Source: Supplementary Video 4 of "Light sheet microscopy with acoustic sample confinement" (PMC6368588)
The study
The authors build an acoustic trap, made of two facing ultrasound transducers in a water-filled chamber, into a light sheet fluorescence microscope. It holds living samples in their medium without contact or agarose gel. They test it on amphioxus and ascidian embryos and larvae and on zebrafish larvae.

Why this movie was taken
It is a time-lapse of living amphioxus (Branchiostoma lanceolatum) embryos, each inside its chorion (fertilization envelope), with more than one embryo held in the same acoustic potential well. No drug treatment is described. The embryos were stained before imaging with Alexa Fluor 555-conjugated wheat germ agglutinin (WGA), a membrane-staining agent; fluorescence is shown in grey, single panel. The exact stage is not stated for this movie, nor whether each frame is a section or an axial projection. The printed clock runs from 00:01 to 01:40 over 100 frames, one unit per frame; it is probably minutes:seconds (about 1 s per frame), but the units are not stated. Scale bar 50 µm.

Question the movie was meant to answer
How do the embryos and their chorions behave over time when several are trapped together?

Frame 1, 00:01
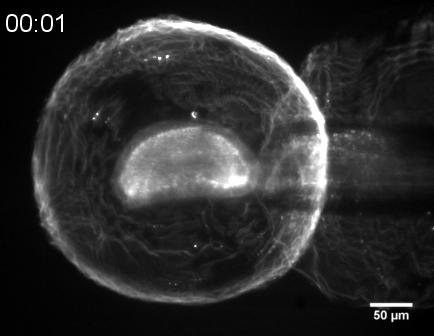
The system is an early amphioxus embryo floating in the fluid-filled perivitelline space of its chorion, the glycoprotein envelope raised from the egg at fertilization. WGA binds N-acetylglucosamine and sialic acid residues, so it labels both the sugar-rich chorion and the embryo's surfaces. The chorion, about 350 µm across, is nearly round here, and its wall carries fine fibres or folds. The embryo, about 175 µm long, fills only a small part of it, leaving ample room to move.

The embryo has a smooth convex side and a flat to slightly concave one, which suggests a gastrula whose vegetal plate is flattening or folding inward, although an oblique optical view could mimic this. The small round body beside the convex side may be a polar body, which would mark the animal pole, but it could be debris.

In lancelets generally, ectodermal cells become ciliated after gastrulation, and their beating turns the embryo inside the envelope before hatching (PMC8174843). No cilia are resolved here.

A second, wrinkled chorion overlaps the edge of the first in view, with no clear embryo visible in it. Acoustic forces hold both without gel, so the movie can test whether the envelopes stay put and whether the embryos move inside them. One frame cannot yet show either.

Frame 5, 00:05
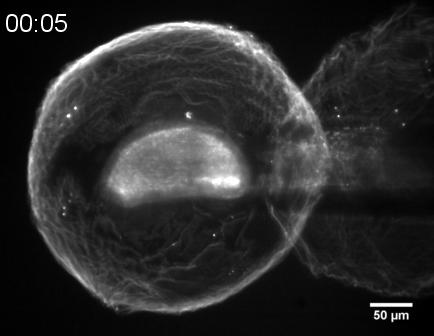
The chorion is turning while the embryo inside it keeps its flat side facing the same way. WGA-bright specks on the envelope wall travel steadily around the embryo, about 40–45° in four clock units, and the embryo shifts by only about 10 µm. The perivitelline fluid therefore lets the envelope slip past the embryo. At this tiny scale, viscosity should make the fluid follow the wall almost at once, so something probably resists the drag on the embryo: acoustic alignment of its non-spherical body, or perhaps gravity. The turning itself could come from acoustic streaming or torque; cilia-driven flow is possible, but nothing here shows it.

The embryo is not wholly still. Its surface speckle shifts roughly 10 µm toward the neighbour relative to its own outline, a first hint that it may be turning slowly about the axis through its convex and flat sides, which would leave its silhouette almost unchanged.

The small round body stays beside the convex side instead of orbiting with the wall, so it does not sit on the chorion. A polar body held near the embryo would fit.

The envelope is a pliable shell: its outline becomes angular as it turns. The neighbouring chorion also changes outline and folds while the two stay overlapped.

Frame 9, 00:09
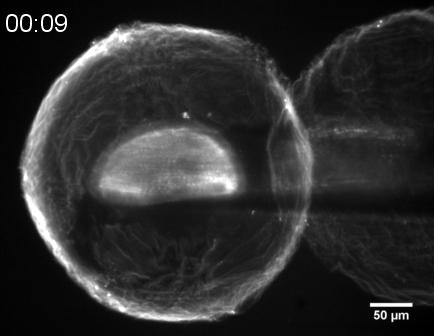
The embryo's chorion keeps turning at much the same average rate, carrying its WGA-bright specks another 40–50° around an embryo whose flat side holds its orientation. The envelope's blunt corners travel with the specks, so they are probably lasting creases in a pliable wall rather than shapes pressed in from outside.

The neighbouring chorion is moving too: its specks climb toward its upper edge, so the two walls run the same way where they meet, like meshing gears. Friction at the contact could couple them, or acoustic streaming could turn each one. The partner lies mostly out of view, so its axis is uncertain.

Chorion and embryo also drift together about 10–15 µm away from the neighbour's centre, yet the envelopes still overlap.

The embryo's surface speckle slides another 12–20 µm toward the neighbour relative to its outline, which strengthens the idea that it turns slowly about the axis through its convex and flat sides. Its flat side looks less concave, with WGA-bright bands now at both ends. Within a few clock units (probably seconds) such a turn, or a slight tilt, brings a different part of the rim into view more plausibly than tissue folds, so the shape remains weak evidence of gastrulation.

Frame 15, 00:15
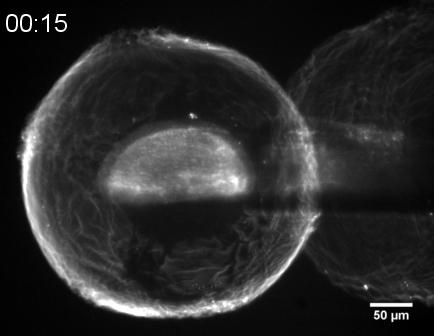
The chorion keeps turning around an embryo that does not follow it, but the rotation is unsteady. The speck cluster on the wall covers only 50–55° in six clock units, fastest at first (about 13° per unit), roughly half as fast around 00:12–00:14, then a little quicker again. The slow spell comes as one of the envelope's blunt corners nears the neighbour, so the creased walls may briefly catch on each other. A fluctuating acoustic drive is equally possible.

The neighbour still counter-rotates, and new specks climb its lower margin toward the contact. Early in the interval its specks move only about half as fast as this chorion's rim. They may lie away from its equator, where a turning sphere's surface moves more slowly, so this alone does not show that the walls slip.

The embryo shifts about 10 µm toward the neighbour without turning in the plane. The bright small body goes with it, while a fainter speck passes by in the wall's direction, riding either fluid or wall. That again favours a polar body, though no tether is visible.

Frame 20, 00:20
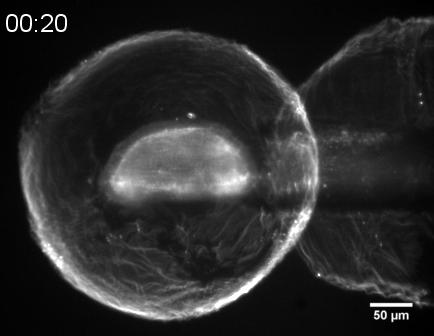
The two envelopes turn in opposite senses at similar surface speeds, which strengthens the case for coupling. The embryo's chorion turns another 45–50° in five clock units, and specks on the neighbour's wall climb through the contact at roughly 25 µm per unit, a little below this chorion's rim speed. Both start slowly and speed up together. Wall friction could transmit the motion, but a shared change in acoustic drive would look the same.

The neighbour's dome has become a straight-sided, cornered outline as its creased wall rotates through view.

The embryo neither turns with the wall nor drifts by more than a few micrometres, and the small body stays beside the convex side. The flat side looks slightly concave again, with brighter, lower corners. Because this hollow fades and returns, the embryo probably changes orientation gently, by tilt or by a slow turn about its own axis, bringing the lips of a shallow vegetal cup into view. That fits a gastrula, but it is not visible invagination.

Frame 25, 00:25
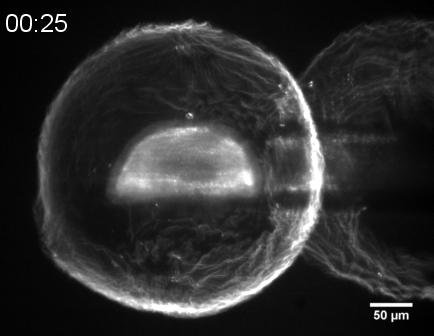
The two envelopes keep counter-rotating where they meet. The embryo's chorion turns another 50° or so, carrying its rim specks and blunt corners around, while the neighbour's specks still climb alongside it. Its outline narrows by about 20 µm as a corner swings around, as expected of a creased, non-spherical shell.

A bright speck on the neighbour's lower margin rises at roughly 15–25 µm per unit and then passes inside the outline of the embryo's chorion. The envelopes' overlap is therefore real and probably one of depth, one lying partly in front of the other, though local denting is possible. A broad, soft contact could transmit rotation, but shared acoustic streaming remains an alternative.

The embryo still does not follow the wall; it shifts about 8–12 µm toward the neighbour. Its flat side loses the drooping lobe and straightens again, another reversal that favours a slight change of orientation over tissue folding. The small body does not make this shift with the embryo, so it ends slightly further back along the convex side, in the direction the wall runs there. It is therefore not fixed rigidly to the visible outline.

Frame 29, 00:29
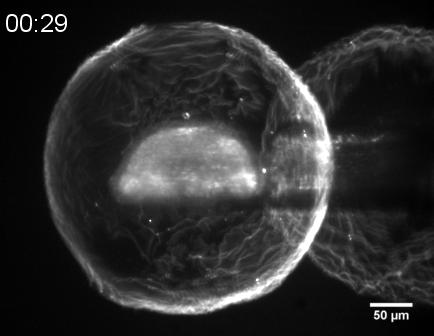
Both envelopes have slowed together but still counter-rotate. The embryo's chorion carries its crease and fibre clusters only about 20–25° in four clock units, close to 5° per unit and half the earlier rate. Specks on the neighbour's margin climb at only about 10–15 µm per unit. Parallel slowing suggests that the walls drag on each other, although weaker shared acoustic streaming would do the same.

The neighbour's margin now shows as a continuous arc inside the embryo's chorion, almost level with the embryo's end. Both outlines stay rounded through the overlap, so I now think the envelopes lie at partly different depths, and the denting I allowed for earlier is less likely. The overlap widens as the chorion shifts about 10 µm toward its neighbour.

The embryo moves only about 5 µm the same way and keeps its orientation, so its envelope slides past it in translation as well as rotation. Its sharp lower band gives way to brighter, blurred ends, probably another slight change of orientation or focus. The small body again fails to follow the embryo: it moves 3–4 µm the other way, slipping further along the convex side in the wall's direction.

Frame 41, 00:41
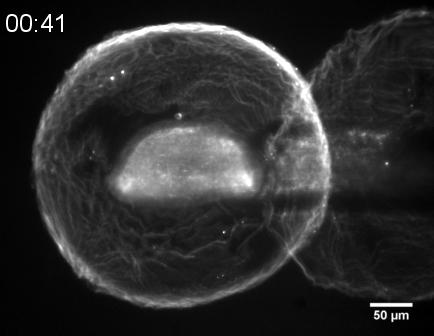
Both envelopes recover from their slowdown and speed up together, still counter-rotating. WGA-bright specks on the embryo's chorion travel about 100° in twelve clock units, rising smoothly from roughly 5° to about 13° per unit. Specks on the neighbour's wall also climb faster, from about 10–15 to roughly 30 µm per unit. This shared acceleration again fits coupled walls, but a changing acoustic drive or streaming fits equally well.

The chorion's blunt corners fade into a smooth, slightly oval outline: a tilted axis may carry lasting creases out of profile, or the pliable wall may be rounding up. The neighbour's lower edge now continues as a fine line inside this chorion, supporting overlap at different depths. By 00:40 the rim specks and fibres stand nearly where they did at 00:01, so this wall has completed one turn.

Even at the higher speed, the embryo is not dragged round with the wall; it shifts only a few micrometres away from the neighbour. That favours a restoring torque, acoustic or gravitational. Its surface speckle, however, creeps about 6–9 µm toward the neighbour across an almost unchanged outline, as expected if it turns slowly about the axis through its convex and flat sides. The small body moves about 8 µm the opposite way. The flat side shows no progressive infolding.

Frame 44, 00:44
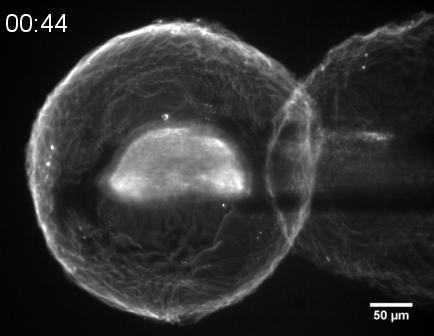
The creased chorion keeps turning at about 14° per clock unit, and its corners come back into profile. A blunt point forms opposite the embryo's flat side and the shoulder leading to the neighbour straightens, while the outline narrows by about 10 µm across and lengthens by nearly 20 µm. This favours lasting creases rotating in and out of view over the rounding-up I allowed for. WGA-bright specks also change distance from the centre as they travel, so the axis is probably tilted.

The neighbour still counter-rotates as quickly as its specks can be followed. Both walls now cross as a clear lens, supporting overlap in depth, and the lens narrows by about 20 µm as the chorion's near wall retreats.

The embryo drifts about 10–15 µm away from the neighbour along with its chorion. It does not turn in the plane with the wall, but its surface speckle moves about 10 µm toward the neighbour relative to its outline, so it probably turns some degrees about the axis through its convex and flat sides. The small body runs about 17 µm the other way, somewhat further than the embryo itself. A body lying behind that axis and turning with the embryo would move so, but fluid drag could also carry it. The hollow between brighter lobes returns within three units, consistent with a cupped embryo turning or tilting in view.

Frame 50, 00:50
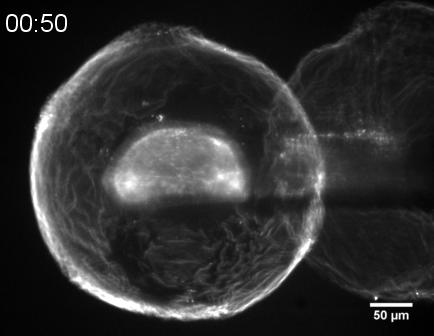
The walls slow again midway through the interval. The embryo's chorion turns about 15–16° per clock unit until 00:46, then falls from about 11° to 7°, for roughly 70° in all. The neighbour still counter-rotates, its upper specks moving away from the contact. The slowdown begins as a blunt corner of the chorion approaches the neighbour. It is the same corner, one turn on, that neared the contact in the slow spell at 00:13, so resistance that depends on the wall's orientation, such as catching creases, gains support over a randomly fluctuating acoustic drive.

The embryo shifts only about 5 µm and does not follow the wall. The small body slips another 6–7 µm along the convex side by 00:47 and then stops, while two speck groups sweep past it in the wall's direction. It is therefore not attached to the wall, but it does not hold station either.

From 00:47 the embryo's surface looks more finely speckled and its hollow deeper between bright rounded lobes, just as the neighbour's inner arc fades. Movement in depth relative to the focal plane could explain this. So could a slow turn about the embryo's own axis, for the speckle continues to edge toward the neighbour relative to the outline. A cupped gastrula still fits, but active infolding is not shown.

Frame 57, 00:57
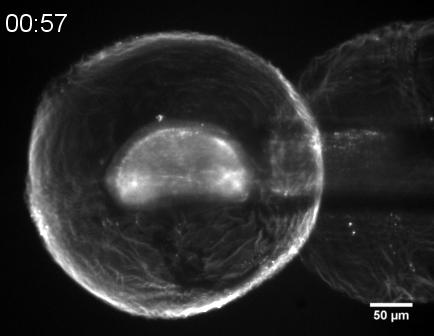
The envelopes are still turning, slowly at first, and pick up again toward the end. WGA-bright specks on the embryo's chorion cover only about 40–45° in seven clock units, and its wall folds swing from horizontal to oblique with them. The slowest spell, near 5° per unit at 00:50–00:54, comes as the blunt corner that neared the contact in the slow spell at 00:13 again reaches the neighbour's edge, one turn later. Creases that catch, or another drag set by the wall's orientation, would explain the repeat better than random changes in acoustic drive.

A paired speck on the neighbour climbs from about 12 to over 20 µm per unit. Instead of following the rim, it crosses inward over the face, so the neighbour's axis is tilted and some of that acceleration is probably projection. The same pair stood at nearly the same place at about 00:16, some 38–39 units earlier, and this chorion's own pattern has returned after the same interval. The two envelopes have therefore made one turn each in step, which supports mechanical coupling like gears, although a shared drive is not excluded.

The neighbour's upper shoulder also rotates out of profile, leaving a smoother dome. The embryo and its small body hold station, and the hollow stays open without visible deepening: a shallow cup, but no evidence of active invagination.

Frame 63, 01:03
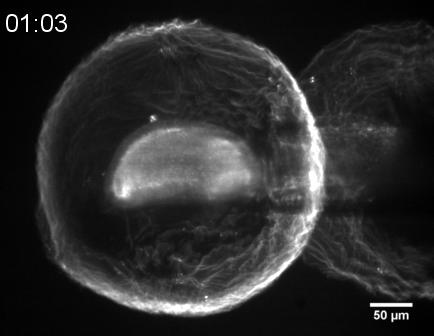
The envelopes speed up again, and the embryo turns too, but about its own axis rather than with the wall. WGA-bright rim specks on the embryo's chorion cover about 70° in six clock units, from near 8.5° per unit to about 16° by 01:01, then ease. A blunt corner forms on the side away from the neighbour and then swings down with the wall, as a lasting crease would. On the neighbour, the paired speck climbs past the contact to the upper notch, so counter-rotation persists. Its shape changes as its folded lower wall comes into profile.

The embryo's surface speckle slides 15–20 µm toward the neighbour relative to its outline, among the fastest shifts so far, while the outline's long axis turns no more than a degree or two. That fits a turn of 10–15° about the axis through the convex and flat sides, coinciding with the fastest wall. The restraint therefore seems to hold the flat side's direction while leaving the embryo free to spin about that axis. Drag from a wall whose own axis is tilted could drive it; beating cilia could too, but none are resolved.

The small body shifts about 10 µm the other way, in the wall's direction, as it would if carried on the far side of the turning embryo or in the fluid. The hollow flattens and the far lip sharpens, as expected of a turning cup, not invagination.

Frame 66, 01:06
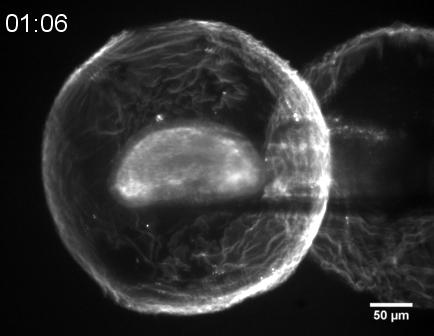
The embryo's chorion slows again. WGA-bright specks on its rim cover about 30° in three clock units, falling from roughly 12° to 7° per unit, and a crumpled patch of wall passes the embryo's convex side. The envelope gains a flat facet on the side away from the neighbour, but no obvious blunt corner crosses the contact. The wall has, however, come back to the orientation it had near 00:29, one turn earlier, when it also slowed to about 5° per unit, and the neighbour's folded face is back as well. Drag set by how the two creased walls face each other fits this repeat better than a randomly changing drive. The neighbour still counter-rotates, its lower-wall specks slowing from about 15–20 toward 11–12 µm per unit.

Chorion, embryo and small body move together about 5–9 µm toward the neighbour. That undoes most of the small body's earlier shift, but shared drift explains it well enough without elastic recovery. The embryo keeps its flat side's direction while its speckle moves a further 5–8 µm across the outline, consistent with a slow turn about its own axis.

The embryo's near end sharpens and its speckled texture returns. This time the neighbour's inner arc sharpens too, so my earlier link between speckling and a fading arc was not a reliable sign of bobbing. The flat side shows no progressive infolding.

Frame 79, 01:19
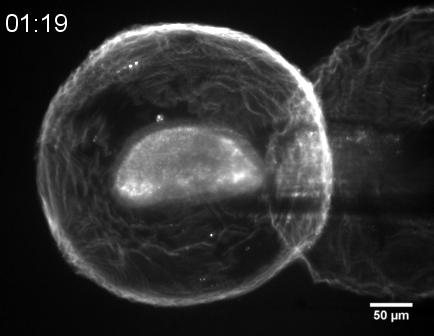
The walls are still turning, at a slow to moderate pace, and the embryo is not following. WGA-bright specks on its chorion travel about 80–85° in thirteen clock units, recovering from roughly 5° to 7–8° per unit. Specks on the neighbour's face climb at about 20–25 µm per unit between 01:13 and 01:17, close to this chorion's rim speed. By 01:19 both patterns are nearly as they were at 00:01 and 00:40, so the two envelopes have made two turns in step, each taking about 39 units. That supports coupling, although a shared drive would need only to turn two similar shells equally fast.

The chorion's flat facet turns out of profile, leaving the outline about 10 µm wider and 10–15 µm shorter, as rotation of a creased shell would. The neighbour's folded lower margin becomes a thin edge, and a sharper lens supports overlap in depth.

Embryo and small body end almost exactly where they began, strong evidence against their riding the wall. A bright speck beneath the embryo circles more slowly than the rim appears to, but it returns to the same place beside the same wall fibre as it had at 00:01 and 00:40. It therefore belongs to the wall, which turns about a tilted axis, rather than to slower perivitelline fluid. The hollow partly flattens again, without progressive infolding.

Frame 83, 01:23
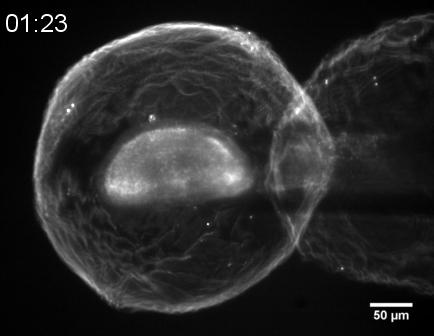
The embryo's chorion keeps turning, at about 7° per clock unit, still without carrying the embryo round. Three WGA-bright specks beneath the embryo's flat side turn with the wall fibres beside them, around a point well below the chorion's centre. Such motion fits specks on one wall turning about a tilted axis.

The shoulder facing the neighbour straightens and ends in a blunt point inside the overlap, while another corner forms on the opposite side. The wall eases only slightly, from about 7.5° to 6° per unit, as that point crosses, so not every crease holds it back strongly. The overlap clears to a sharp, double-edged lens, again fitting crossed walls. The neighbour's specks still climb, at about 10–20 µm per unit, though tilt prevents a firm comparison with this rim.

Embryo and small body drift about 10 µm away from the neighbour. The flat side keeps its direction, while the embryo's speckle shifts a further few micrometres toward the neighbour relative to the outline, so the slow turn about its own axis probably continues. The flat side shows no progressive infolding.

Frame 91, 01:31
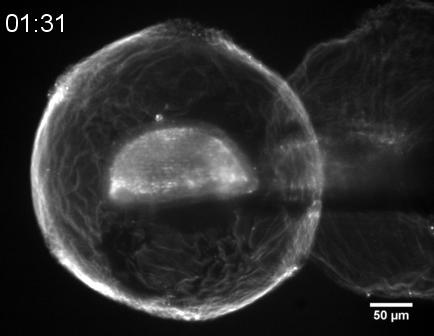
The embryo's chorion makes almost another quarter turn around an embryo that does not follow it, but unevenly: it speeds up to about 14° per unit at 01:27 and falls back to about 6° by 01:30. Its blunt lower corner swings round toward the contact, and the crumpled, speck-rich patch leaves the neighbour's side and travels over the convex side, both by about 80° in eight clock units. The fall comes as that corner reaches the neighbour's edge, as it did at 00:13 and 00:52. A third slow spell at the same orientation strengthens the case that drag depends on how the creased walls face each other, whether by catching or by shape alone.

The point inside the overlap rotates out of profile, so the chorion's near wall retreats and the lens narrows before the neighbour's inner arc blurs. A bright speck beneath the embryo moves with a nearby wall fibre, which swings from oblique to nearly upright, again marking it as part of the wall. The neighbour still counter-rotates: a speck pair climbs and leaves over its top at roughly 12–18 µm per unit, slower than this chorion's rim (about 30), though tilt limits the comparison. A stepped shoulder appears as its folds turn into profile.

Embryo and small body drift slightly away, then about 10 µm toward the neighbour. The flat side looks straighter and sharper, probably from a change of orientation or focus, with no progressive infolding.

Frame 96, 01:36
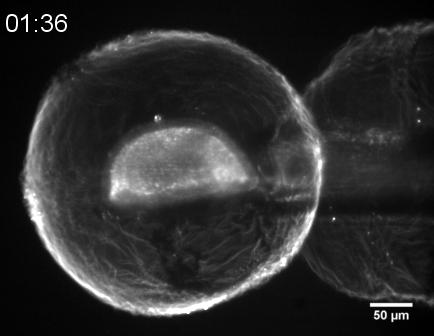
The embryo stays almost motionless while its chorion turns another 45–50° in five clock units, so the hold against fluid drag persists. WGA-bright rim specks start at about 6–7° per unit, with the blunt corner at the neighbour's edge, and speed up to 10–12° as the corner climbs into the contact. The wall is therefore slow while the corner approaches and faster once it has entered, as in the two earlier turns, which fits drag that depends on how the creases meet. The crest above the embryo's convex side rotates away, leaving a rounder outline about 15 µm shorter and slightly wider, as expected of a creased shell.

The neighbour still counter-rotates. A speck on its lower margin speeds from about 10 to 30 µm per unit, then eases to about 20 as it crosses inward toward the contact, so a tilted axis still limits comparison with this rim. Its stepped shoulder turns into a smoother dome, and its inner arc sharpens again in the overlap.

The small body stays beside the embryo. Near one end, a rounded bright lobe and a slight hollow return, probably through a change of orientation or focus rather than infolding.

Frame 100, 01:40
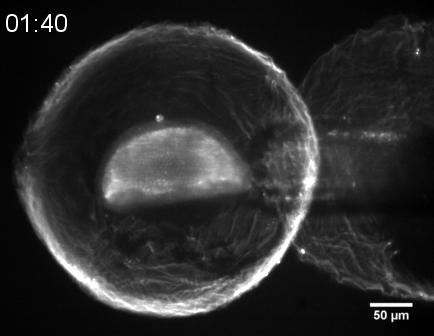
The two envelopes still counter-rotate in the trap while the embryo keeps its flat side's direction. WGA-bright rim specks on the embryo's chorion travel about 35–37° in four clock units, at a fairly even 9° per unit. By the last frame the wall is nearly where it was at 00:20 and 01:00, and so is the neighbour's, so the pair has stayed in step for two more turns. The neighbour's lower margin turns into a crumpled, slanting edge as its folds rotate into profile. A speck pair climbing its face slows while the pair's spacing shrinks, as expected of foreshortening near the edge, so the wall itself need not be slowing.

The embryo drifts about 3–5 µm away from the neighbour, and the small body moves 2–3 µm the other way. The difference is small. It could mean a loosely held polar body or free debris, or a body turning with the embryo as the embryo spins slowly about its own axis, so its identity stays open.

The trap has kept the envelopes together but not still. Their drive, by contact, streaming or cilia, remains unresolved, and the embryo shows no progressive infolding.

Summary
A probable amphioxus gastrula floats in perivitelline fluid inside a loose, creased chorion that turns around it. From 00:01 to 01:40 the WGA-labelled wall made just over two and a half turns, nearly the same specks and fibres returning at 00:01, 00:40 and 01:19. Speed varied from about 5° to 16° per clock unit. Slow spells came back at the same wall orientations (00:13, 00:52 and 01:30; 00:29 and 01:07). A second chorion counter-rotated alongside, so the walls moved the same way where they met, and it returned to its own starting patterns almost in step, turn for turn.

The embryo did not follow the wall: its flat side kept its direction within several degrees and it shifted only 5–15 µm at a time. It was not still, however. Its surface speckle moved steadily toward the neighbour across a nearly fixed outline, fastest midway between its sides and little near the convex apex. That fits a slow turn, very roughly 70–110° in all, about the axis through the convex and flat sides. The small body moved the opposite way, by about 50–60 µm relative to the outline by 01:01, then stayed. The flat-to-hollow side came and went without progressive infolding, and no cilia were resolved.

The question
The movie answers this partly. The two envelopes remain together, overlapping in view, while both keep turning in opposite senses. The trap therefore confines position without stopping rotation. The chorions change outline as their folds turn into profile, with no visible rupture or hatching. The second embryo never comes clearly into view, so its behaviour is unknown.

The paper's other movies narrow the cause. In Supplementary Video 3 a single trapped chorion also turns, more slowly, around an embryo that keeps its flat side's direction, so a neighbour is not needed. In Supplementary Video 2 two touching trapped chorions at mid-gastrula hardly turn in as many frames, so trapping plus contact is not always enough. The authors' title for Video 3 says rotation speeds up with age, which fits cilia, known to turn lancelet embryos in the envelope after gastrulation (PMC8174843). Trap settings and frame intervals may differ between movies, and no field-off case is shown, so streaming and acoustic torque remain open. The movie is also too short to judge development or viability.

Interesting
1. The embryo resists co-rotation but seems free to spin about one axis. A torque, acoustic or gravitational, that fixes only the flat side's direction would do this, with drag from a tilted wall or cilia driving the spin. Confidence is high for the resistance, moderate for the spin, low for the cause. Switch off or retune the field, reorient the chamber, track beads in the perivitelline fluid, and inhibit cilia.

2. The two chorions turn one for one, and slow at the same orientations each turn. Creased walls that drag on each other like rough gears would explain both; a shared drive acting on similar, non-spherical shells could mimic it. Confidence is high for the repeat, moderate for contact. Separate the pair or trap chorions of unequal size.

3. The chorion keeps its creases. The same folds and corners recur after full turns, so the wall is pliable but holds its shape over this time. Whether the folds are native or caused by handling is unknown. Compare untrapped chorions and measure perivitelline osmotic pressure.

4. The small body never orbits with the wall. It may be a polar body turning with the embryo on its far side, or debris in slow fluid near it. Confidence is low. A DNA stain with three-dimensional imaging would test identity and tethering.

